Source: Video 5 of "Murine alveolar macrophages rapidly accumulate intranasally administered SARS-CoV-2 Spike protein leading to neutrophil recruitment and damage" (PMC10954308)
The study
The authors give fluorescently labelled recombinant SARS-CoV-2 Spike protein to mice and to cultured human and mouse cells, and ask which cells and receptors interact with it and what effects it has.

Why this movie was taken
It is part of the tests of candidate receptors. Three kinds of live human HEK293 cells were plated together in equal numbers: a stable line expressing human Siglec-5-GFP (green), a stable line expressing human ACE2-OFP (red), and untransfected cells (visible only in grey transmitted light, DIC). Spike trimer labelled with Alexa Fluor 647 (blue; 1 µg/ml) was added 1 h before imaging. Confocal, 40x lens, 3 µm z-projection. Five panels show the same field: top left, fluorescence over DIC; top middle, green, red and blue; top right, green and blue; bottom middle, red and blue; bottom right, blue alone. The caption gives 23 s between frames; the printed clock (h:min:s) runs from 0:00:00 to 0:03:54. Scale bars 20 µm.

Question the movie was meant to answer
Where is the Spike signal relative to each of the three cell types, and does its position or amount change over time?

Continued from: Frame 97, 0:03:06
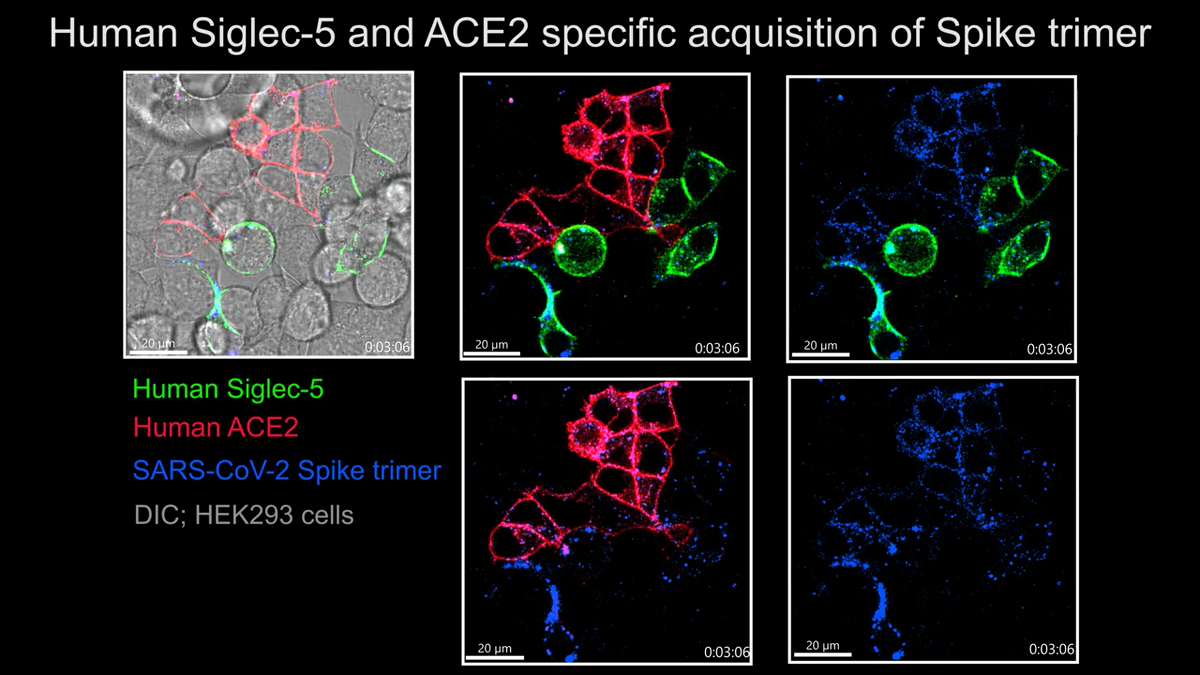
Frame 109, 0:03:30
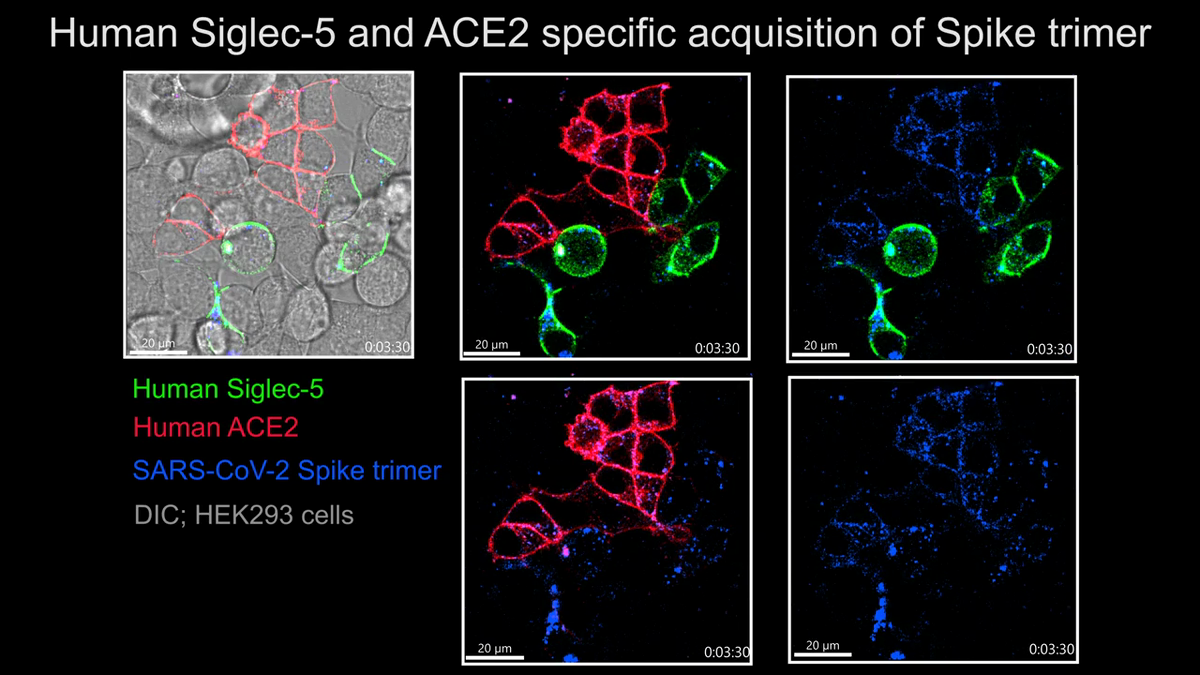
The Siglec-5 and ACE2 cells still hold most of their captured Spike, but the elongated cell's outer process fades sharply: Spike there more than halves and Siglec-5 falls by about two fifths, as expected if Spike is attached to receptor-bearing membrane that has left the section. Siglec-5 on the rounded cell and ACE2 in the large cluster also dip, by about 4 to 6%. Shared dips have reversed before, so a small focal change is likelier than shedding or retraction. The protrusion beside the neck remains about 3 µm long, so the cell has not simply withdrawn its fine extensions.

Along the neck, Siglec-5 now marks the two sides more distinctly, with several Spike clumps between them. These could be cargo in vesicles inside the neck or clusters on membrane above or below, which the 3 µm projection cannot separate. The Spike beads that lined both sides of the dark centre are now sparse, so they are no firmer a sign of location than the neck clumps.

The rounded Siglec-5 cell keeps its contact patch, ACE2 cells keep beaded borders, and untransfected cells show no obvious gain.

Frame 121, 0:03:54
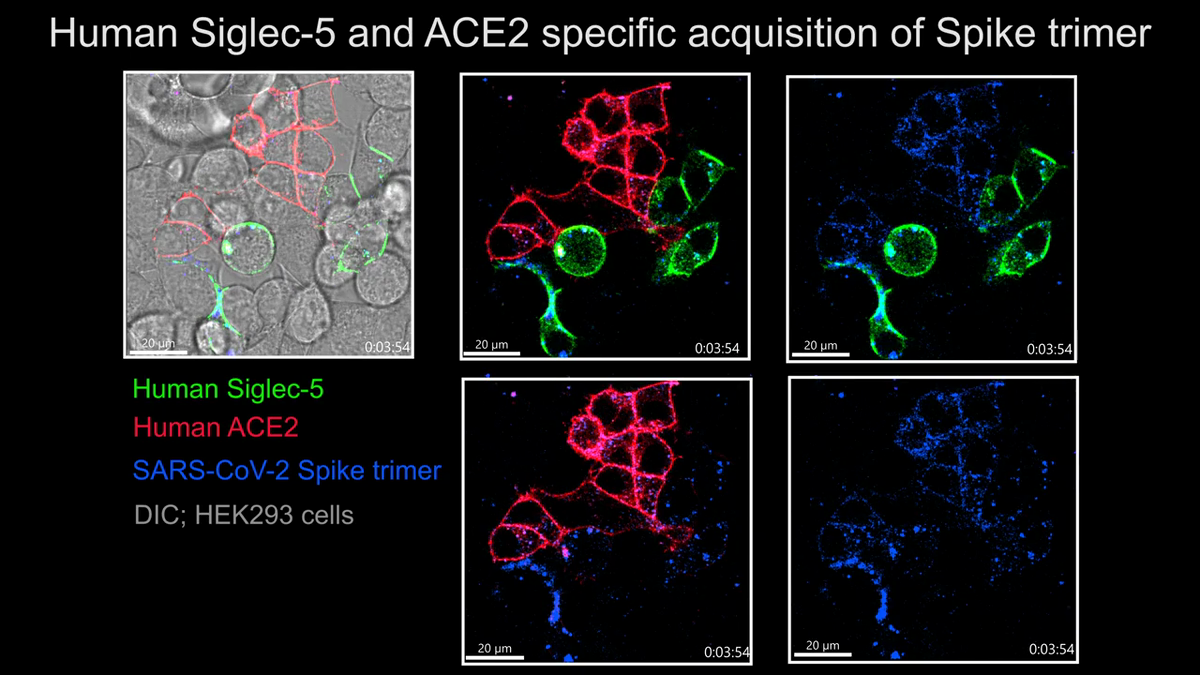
The cells finish the movie with Spike still on the receptor-bearing populations and no clear transfer. In the elongated cell, Spike returns strongly along the outer process and Siglec-5 partly, in patches, so the earlier loss was not shedding. Siglec-5 also fills the neck, overlapping a nearly continuous Spike band. The rounded Siglec-5 cell and ACE2 cluster brighten at the same step, so the section probably moved back, which modestly favours Spike clusters on membrane over vesicles.

The rounded Siglec-5 cell has receptor around its whole rim, yet its Spike sits in two patches: one at the ACE2 contact, within a compact body bearing ACE2, Siglec-5 and Spike, and a smaller one on the ACE2-facing arc near a thin ACE2 strand. The opposite rim is almost bare. Receptor presence alone therefore does not set local loading. ACE2 contact, clustering, trimer aggregation or masking of Siglec-5 by the cell's own sialic acids (reported for Siglec-5, PMC7991587) may contribute.

Since the start, Spike over ACE2 cells has drifted down by about 9%, while Siglec-5-GFP has faded by more than a quarter without a matching loss of Spike from its cells. Internalisation remains unresolved.

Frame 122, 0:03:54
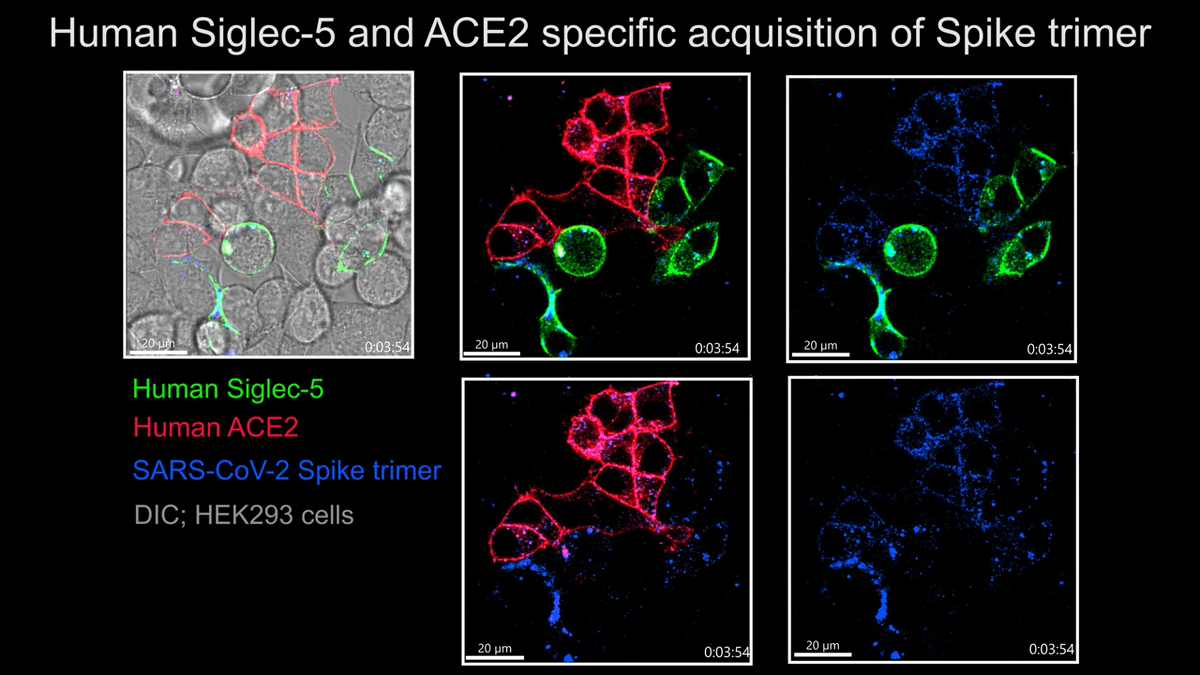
The cells show no new behaviour here: the clock still reads 0:03:54, and Siglec-5, ACE2, Spike and the DIC view all match the previous frame. This is the last time point held on screen, so its stillness is not further evidence that Spike is stable.

Spike's final distribution therefore stands: heavy, uneven patches on Siglec-5 cells, finer beads along ACE2 borders, and only scattered specks on untransfected cells. This near-constant signal does not by itself show that each bound trimer stays put. The background mentions no wash, so free Spike may still have been present, and a steady signal could equally reflect binding balanced by release or uptake. Telling these apart would need a washout or bleaching of bound Spike, and a surface-strip or endosome marker would show how much is inside.

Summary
Siglec-5 and ACE2 cells each capture Spike and carry it in different patterns, while untransfected neighbours have few specks. ACE2 binds Spike's receptor-binding domain; Siglec-5 probably recognises sialylated glycans on Spike. Most visible capture preceded imaging: at 0:00:00, after one hour's exposure, fine Spike puncta bead the ACE2 cells' borders, and larger patches coat the elongated Siglec-5 cell's process and neck and mark the rounded Siglec-5 cell's contact with an ACE2 cell.

From 0:00:00 to 0:03:54 this pattern persists. Spike over ACE2 cells drifts down by about 9%, and over Siglec-5 cells fluctuates without a clear trend. Siglec-5-GFP fades by more than a quarter, mostly in the first 70 s, without a matching Spike loss, so bleaching is the likely cause. The elongated cell's outer process repeatedly loses and regains Siglec-5 (gaps near 6 µm at 0:00:46, 5 µm at 0:01:33 and 0:03:30 in total, against about 1 µm at 0:01:10 and 0:03:06). From 0:01:10, small changes in the rounded Siglec-5 cell and large ACE2 cluster largely rise and fall with it, so small focal movements explain this better than breakage. Other changes are slower or local: the rounded ACE2 cell's dim centre widens from about 6 to 9 µm while blebs come and go on its edge, a protrusion beside the elongated cell's neck lengthens from about 1 to 3 µm by 0:02:20, and Spike gathers at the large ACE2 cluster's free corner from then on.

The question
The movie answers partly. Location by cell type is clear in every frame, from 0:00:00 to 0:03:54: Spike lies along ACE2-bearing borders and in patches overlapping Siglec-5, with little on untransfected cells. Spike spots are roughly fifteen times denser over receptor-bearing cells than elsewhere. This supports receptor-associated capture, though one field without blocking or mutant receptors cannot prove direct binding. Over four minutes the large deposits keep their places and total Spike falls by only about 6%, but the brightest deposits are saturated in the display, so changes within them could be hidden. Small puncta cannot be followed across 23 s. The movie misses initial capture and cannot settle surface versus internal Spike: the Spike over an ACE2 patch beside a nucleus in the smaller ACE2 group, clear at 0:00:00 and 0:01:33 and looser by 0:02:20, could be endosomes or folded membrane. Free Spike may have remained, so a steady signal could be stable binding or balanced exchange.

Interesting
First, the rounded Siglec-5 cell carries Spike almost only on its ACE2-facing side, throughout: a contact patch in which Spike, Siglec-5 and ACE2 overlap, and a smaller patch near a thin ACE2 strand. Trimers might bridge receptors on the two cells; aggregates, a captured ACE2 membrane fragment or overlapping membranes could look the same. The asymmetry is clear, its cause is not. Counting contact and free-edge patches, with receptor-binding-domain or lectin-site mutants, would test bridging.

Second, Siglec-5 cells carry coarser Spike deposits than ACE2 cells, and the elongated cell far more than its flat Siglec-5 neighbours. The pattern is clear here, but its cause is uncertain: receptor clustering, trimer aggregation, or masking by the cells' own sialic acids, reported for Siglec-5 elsewhere (PMC7991587). Sialidase treatment (which could also strip Spike's glycans), aggregate-free trimer and receptor-normalised Spike measurements would help.

Third, thin ACE2-bearing strands link the two ACE2 groups, with some Spike nearby, and last throughout. They could be retraction fibres or intercellular bridges that might carry Spike. The strands are fairly certain, transport is speculative. Faster volumetric imaging, actin labelling and bleaching of Spike on a strand would test it.

